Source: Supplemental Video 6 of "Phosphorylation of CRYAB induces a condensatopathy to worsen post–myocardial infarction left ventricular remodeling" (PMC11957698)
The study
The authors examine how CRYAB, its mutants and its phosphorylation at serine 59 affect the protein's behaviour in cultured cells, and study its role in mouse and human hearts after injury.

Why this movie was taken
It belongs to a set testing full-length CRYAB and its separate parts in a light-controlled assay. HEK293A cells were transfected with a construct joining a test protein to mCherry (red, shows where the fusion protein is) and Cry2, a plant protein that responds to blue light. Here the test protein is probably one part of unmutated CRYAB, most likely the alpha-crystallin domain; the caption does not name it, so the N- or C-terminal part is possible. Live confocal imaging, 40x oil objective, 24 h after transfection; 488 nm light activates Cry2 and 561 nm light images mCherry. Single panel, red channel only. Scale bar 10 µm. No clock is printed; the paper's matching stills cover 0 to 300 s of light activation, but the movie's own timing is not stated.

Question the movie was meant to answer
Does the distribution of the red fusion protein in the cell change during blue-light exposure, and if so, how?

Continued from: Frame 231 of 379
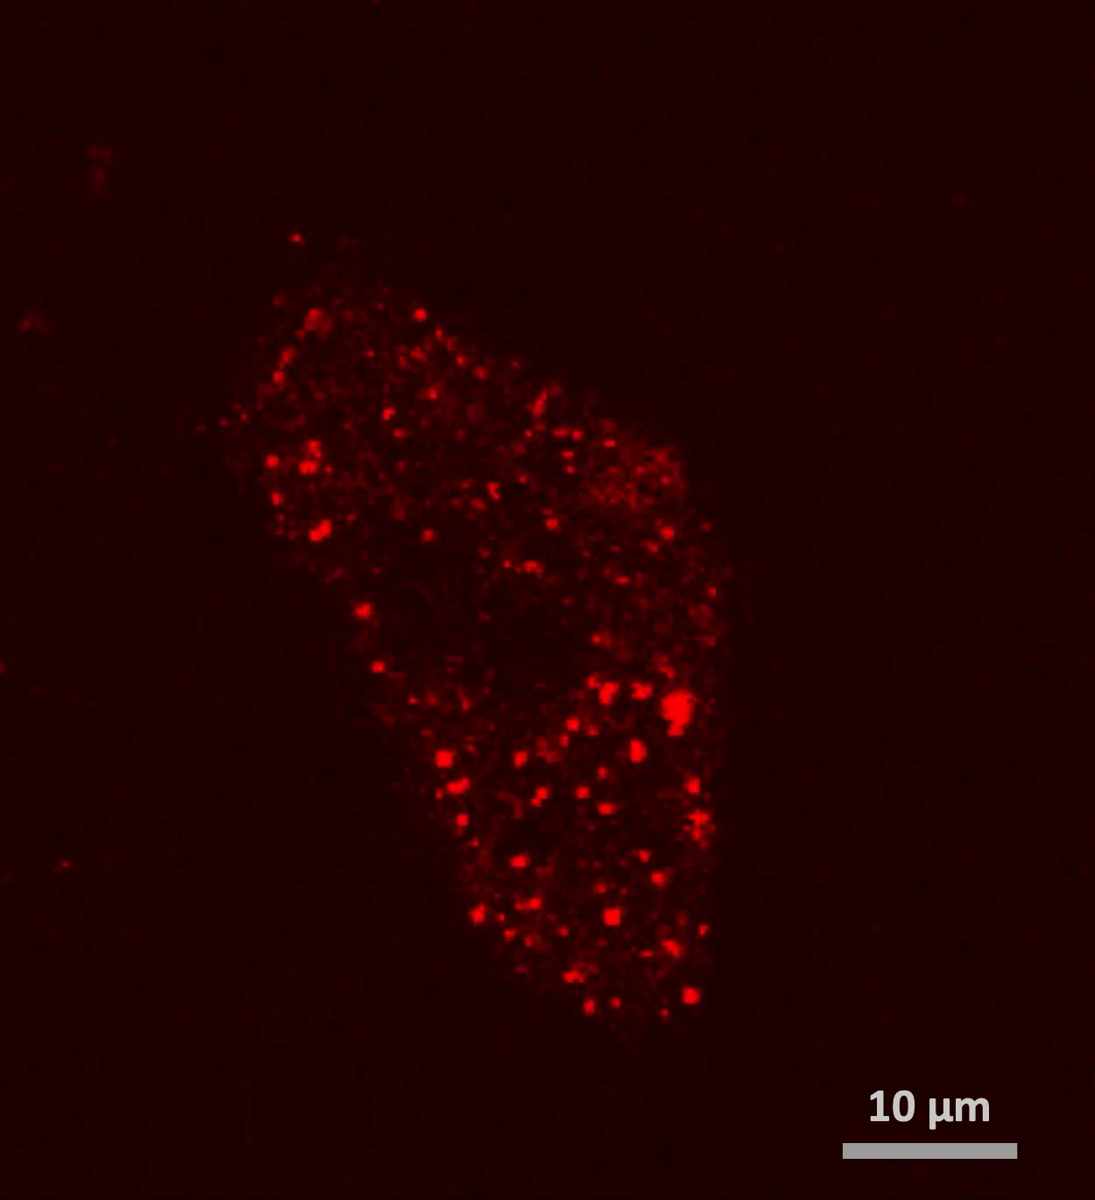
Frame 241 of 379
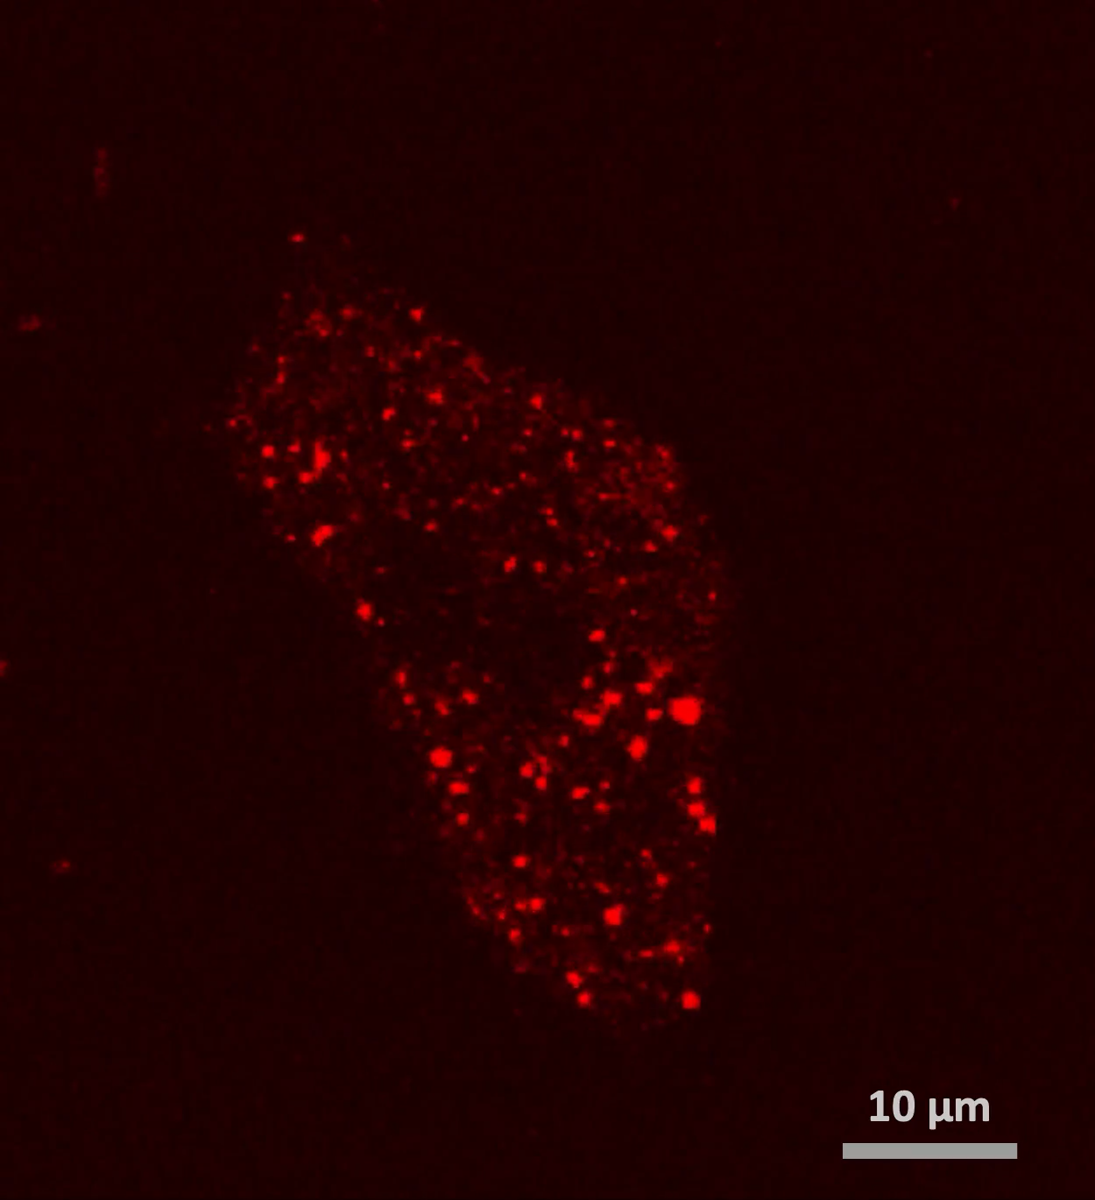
The fusion protein's foci rearrange in what is probably a single fresh scan, and the largest focus gives an ambiguous answer to the fusion test. Its lobed body, nearly 3 µm long, is a compact focus of about 1.9 by 1.7 µm by frame 236. Rounding suits liquid-like relaxation after fusion, but the profile has shrunk without widening, and a small focus now sits beside it on the nuclear side. A lobe may therefore have detached or left the focal plane. The shape stays constant to frame 241, but that is the same scan held, so it adds no support.

Along the nearby edge, the irregular lower member of the pair resolves into two touching foci, forming a short chain with the upper one. Near the nuclear border, foci also line up into an elongated cluster. Such contacts without clear rounding suggest slow or selective fusion, perhaps limited by viscosity or crowding. The far-corner focus remains single, and dispersed protein persists.

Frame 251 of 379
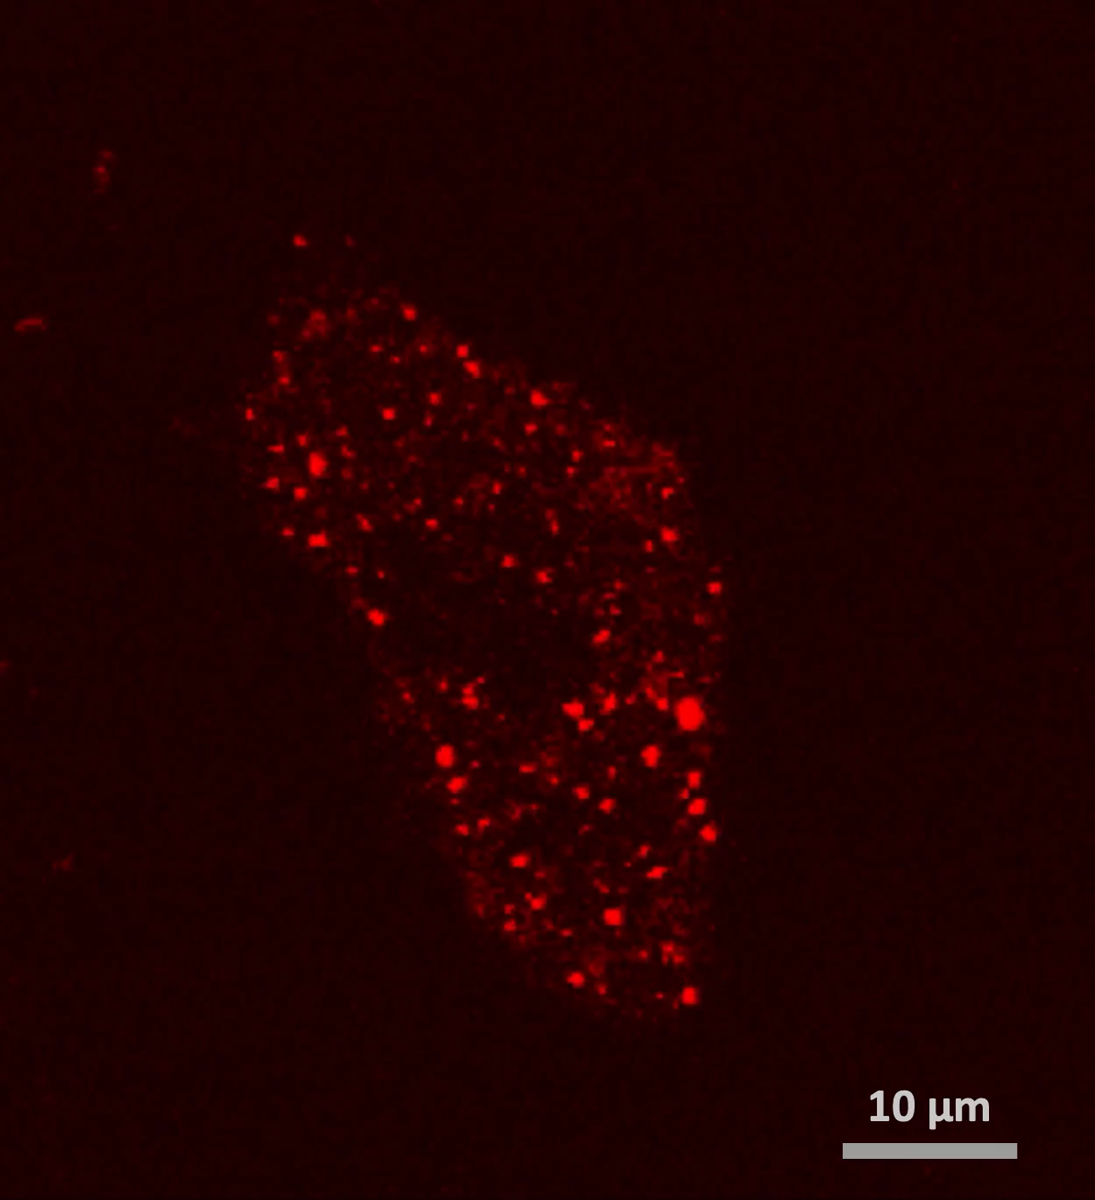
The fusion protein's foci meet and part without lasting fusion in this interval, which covers about three fresh scans. The chain along the nearby edge comes apart: its lower two members, touching at frame 241, are about 1.6 µm apart by 251, and all three remain distinct. A cluster in the mid-cytoplasm draws into a three-armed body at 243, then resolves into separate foci by 248 and is only faint by 251. The elongated cluster at the nuclear border also breaks into individual foci.

Contact alone therefore seldom commits these foci to merging. Their surfaces may resist coalescence, the material may be viscous or gel-like, or they may only overlap at different depths.

The largest focus becomes broad and lobed at 243, rounds to about 1.9 µm by 248 and stays compact at 251. Relaxation after fusion is possible, but given the other separations, a departing neighbour explains it equally well. The far-corner focus stays single, and dispersed protein remains.

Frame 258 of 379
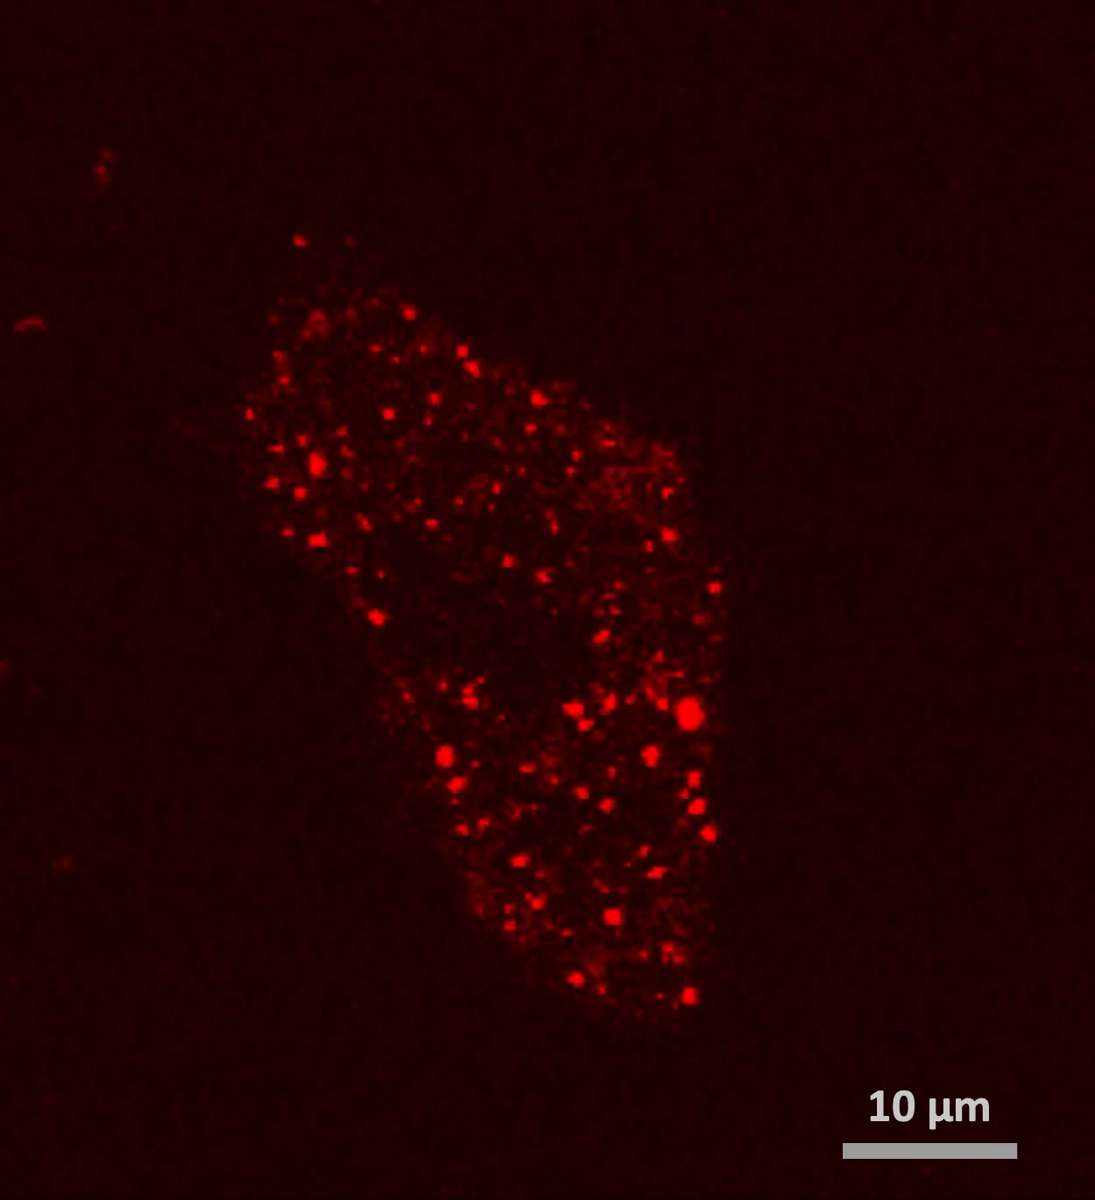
The fusion protein shows no visible change over this interval: the compact largest focus, the three distinct foci along the nearby edge, the single far-corner focus, the small foci beyond the nucleus and the fine speckle of the dispersed pool all match frame 251. This is probably one confocal scan held on screen again, so it does not show that the condensates have stopped moving, fusing or exchanging with soluble protein.

The recent partings therefore gain no new support. The separation of the lower two edge foci and the fading of the mid-cytoplasmic cluster need fresh scans. If the edge foci touch and part again, that would favour surfaces that resist coalescence; if they join and round up, slow fusion becomes more likely. Partial conversion into many separate cytoplasmic foci, with some protein still dispersed, remains the best reading.

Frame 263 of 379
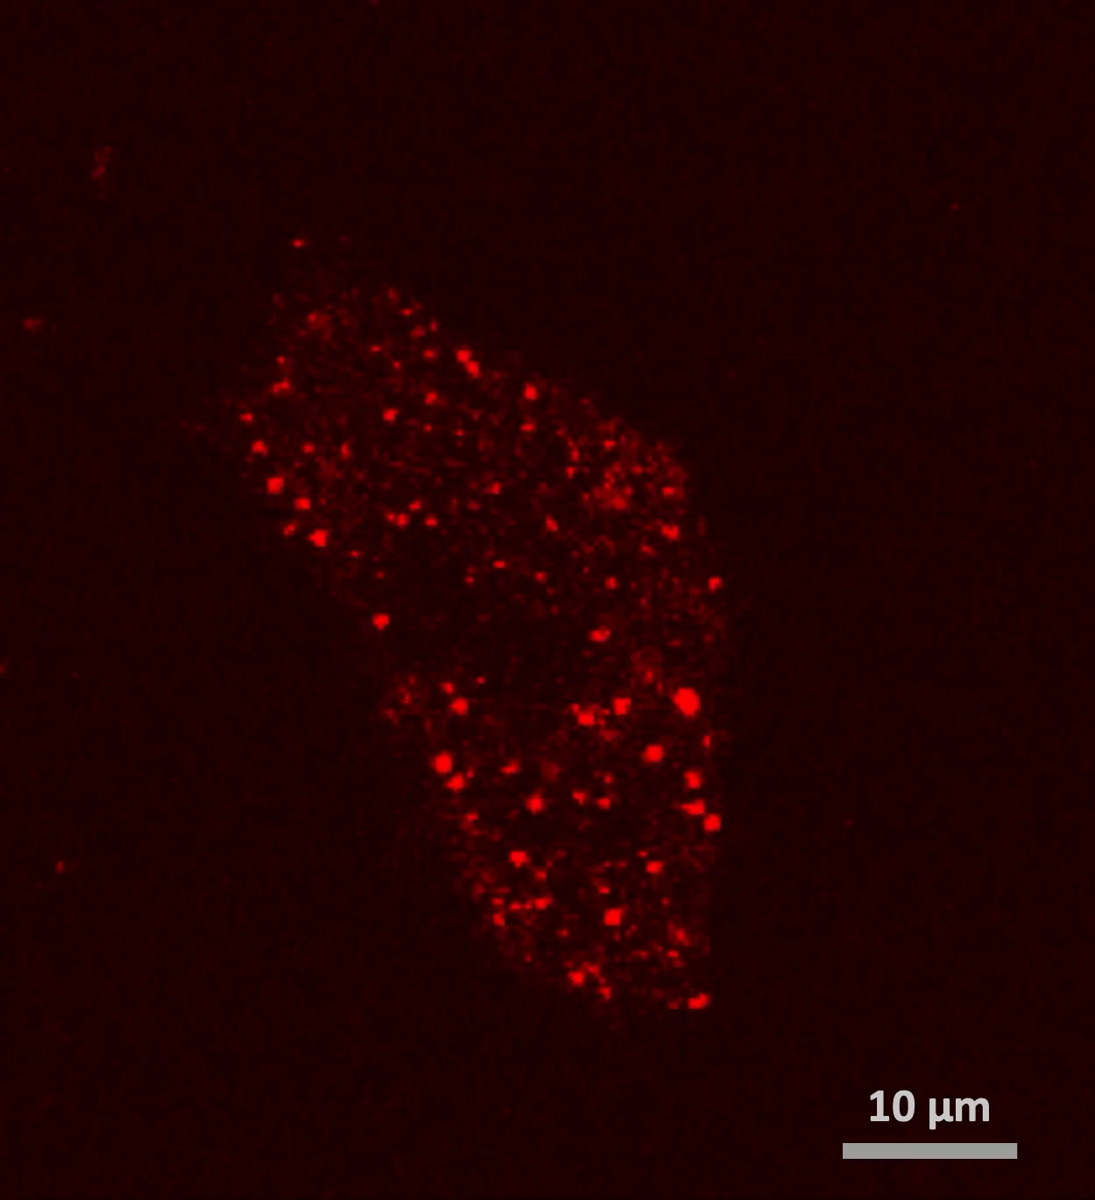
The fusion protein's foci keep gathering and parting across what are probably two fresh scans, with the first held to frame 262. The best new candidate for coalescence is in the mid-cytoplasm, where a faint, irregular cluster at 259–262 gives way to one compact focus about 1 µm across at 263. The focus below the largest one also stretches into a lobed body at 259, then is round again by 263. Fusion and relaxation would fit both, but motion through the focal plane remains possible.

The largest focus broadens against small neighbours, then returns to a compact 1.6–1.7 µm, so repeated contact still brings it no lasting growth. The lower two edge foci close from about 1.7 to 1.2 µm without joining, leaving that test undecided.

Beyond the nucleus, one bright focus dims and is gone by 263. It probably left the plane, since light-driven assembly makes dissolution less expected, though neither is shown. Some dispersed protein remains.

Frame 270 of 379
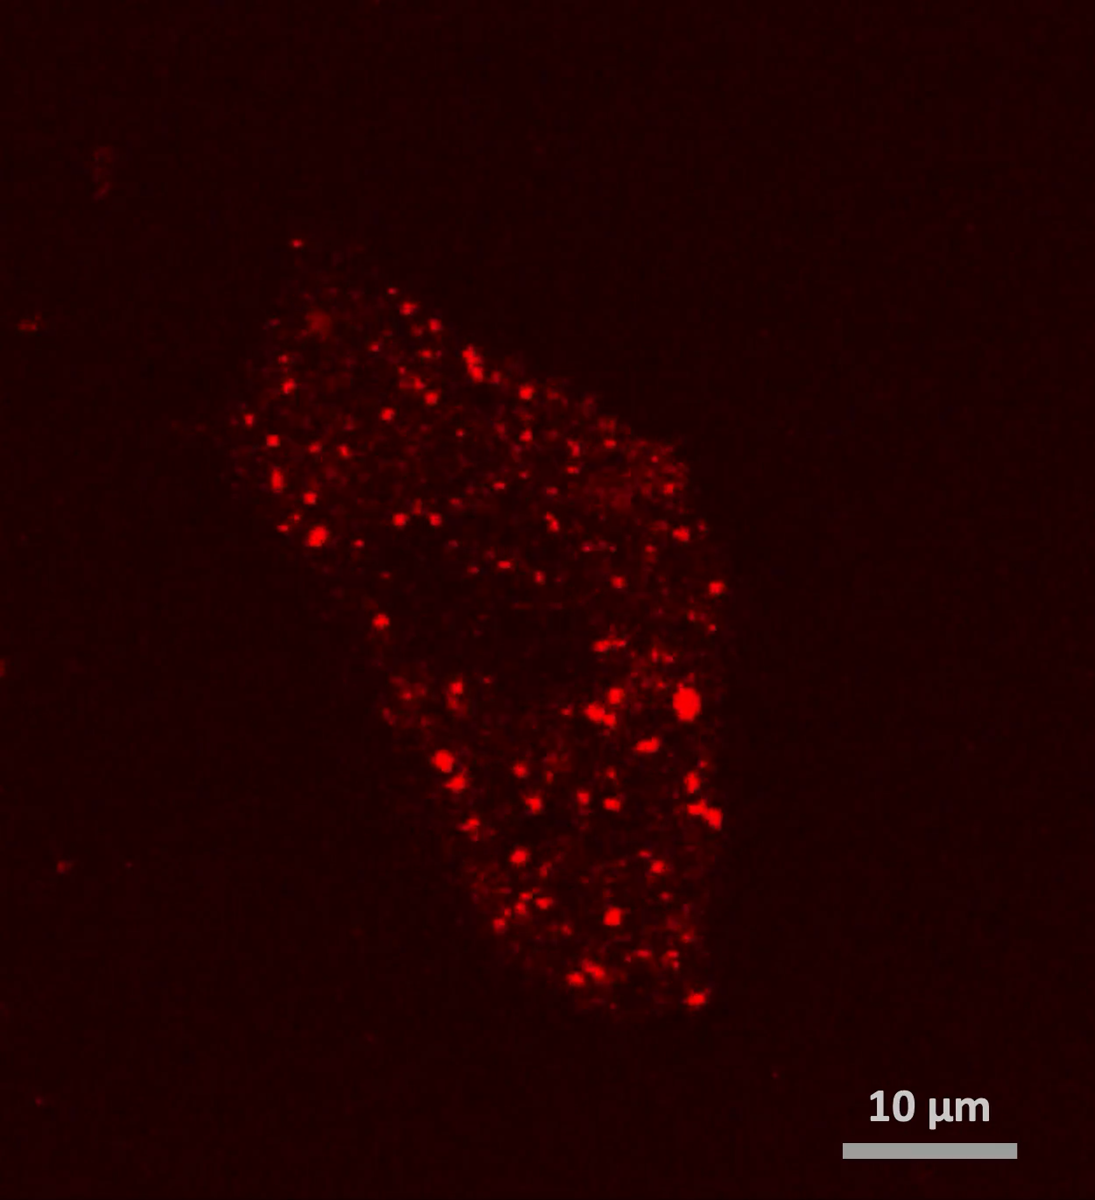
The fusion protein's foci shift once in this interval, since frame 263's scan is probably held to 269 and only 270 is fresh. The lower two foci along the nearby edge, about 1.2 µm apart before, now meet in one lobed body, while the upper one stays separate. That is the contact I was waiting for, but the lobes have not rounded up, and this pair has touched and parted before, so docking is as likely as early fusion.

The largest focus lengthens to about 2 µm without widening much, and the focus below it stretches again. Repeated elongation and recovery could mean deformable condensates, unresolved neighbours or movement during the scan. Two foci near the nuclear border also draw closer without merging.

Beyond the nucleus, a patch near the edge that showed a few small puncta at 263 is hazy again, as in most earlier scans. It has held more dispersed protein than its surroundings since the first frame, so local scarcity cannot explain why it forms few lasting foci; a mesh of unresolved clusters or a structure that holds the protein in place are possible. The far-corner focus remains single, and conversion is still incomplete.

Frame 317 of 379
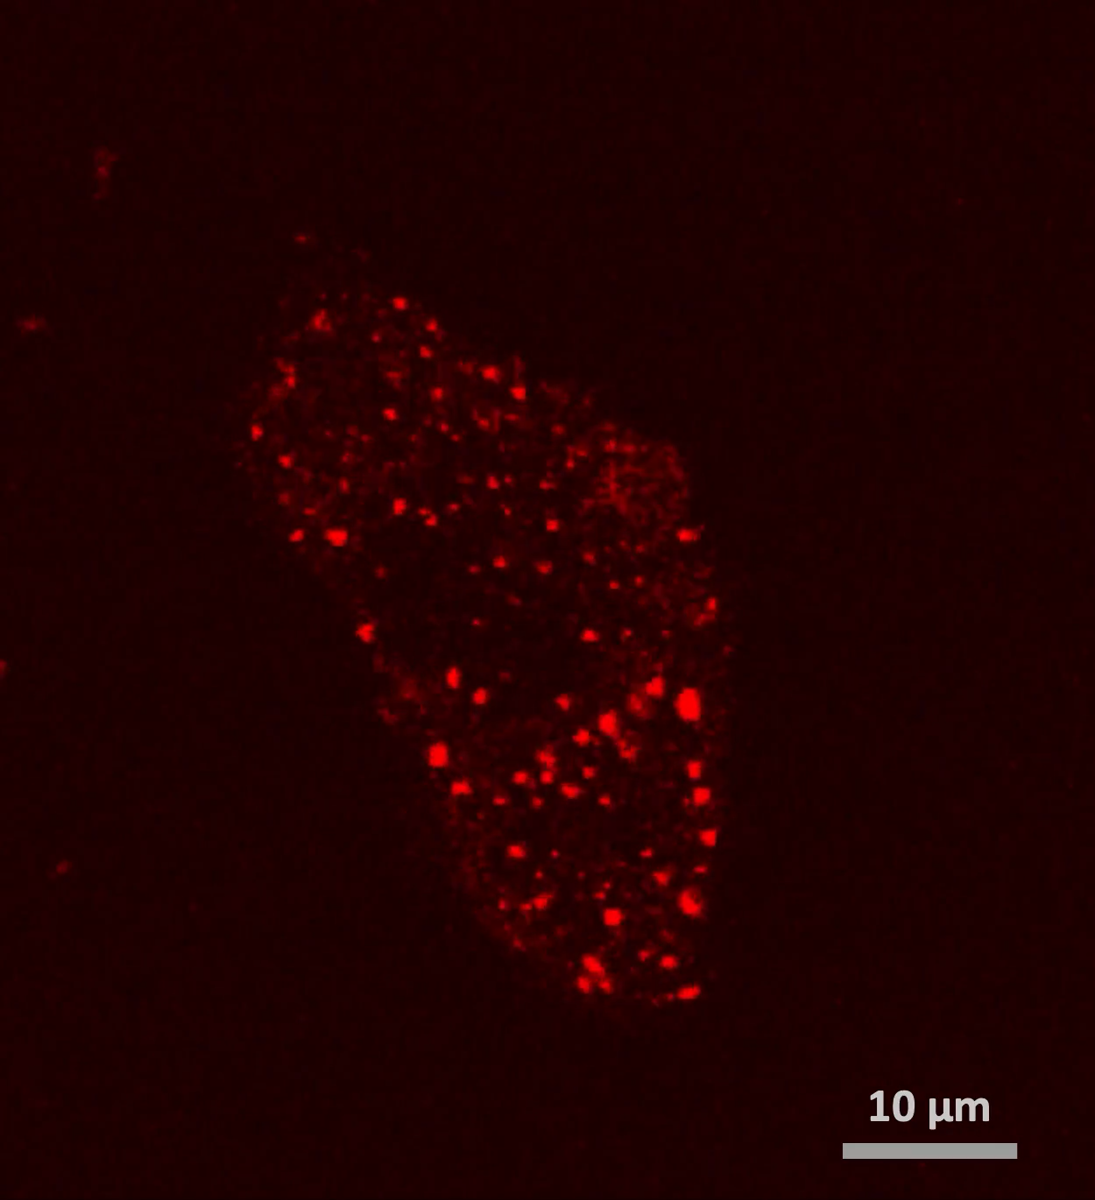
The fusion protein's foci keep meeting and parting, and the latest contacts mostly come undone. Along the nearby edge all three foci form one chain by about frame 278, then the middle one changes partner: it leaves the lower focus by about 284, touches the upper one until about 300, and lies free of both by 306. The lower pair is about 2.5 µm apart at 317, so the contact at frame 270 was docking or overlap, not early fusion. Near the nuclear border, several foci crowd into one irregular chain at 289–295, then spread again by 301 into an arc of distinct foci. The largest focus touches a neighbour at 301 and frees itself by 309, with no net growth. Brief contact without merging suggests viscous material or surfaces that resist coalescence.

One large focus is new on the same edge, toward the far corner. It passes from haze to a compact spot at about 284, back to haze at 289, and is bright from about 296. That flicker favours a body moving through the focal plane over steady local growth.

Beyond the nucleus, small foci keep roughly the same number, while the hazy patch persists over all these scans, still brighter than its surroundings. It therefore holds dispersed protein or unresolved clusters that do not gather into lasting foci.

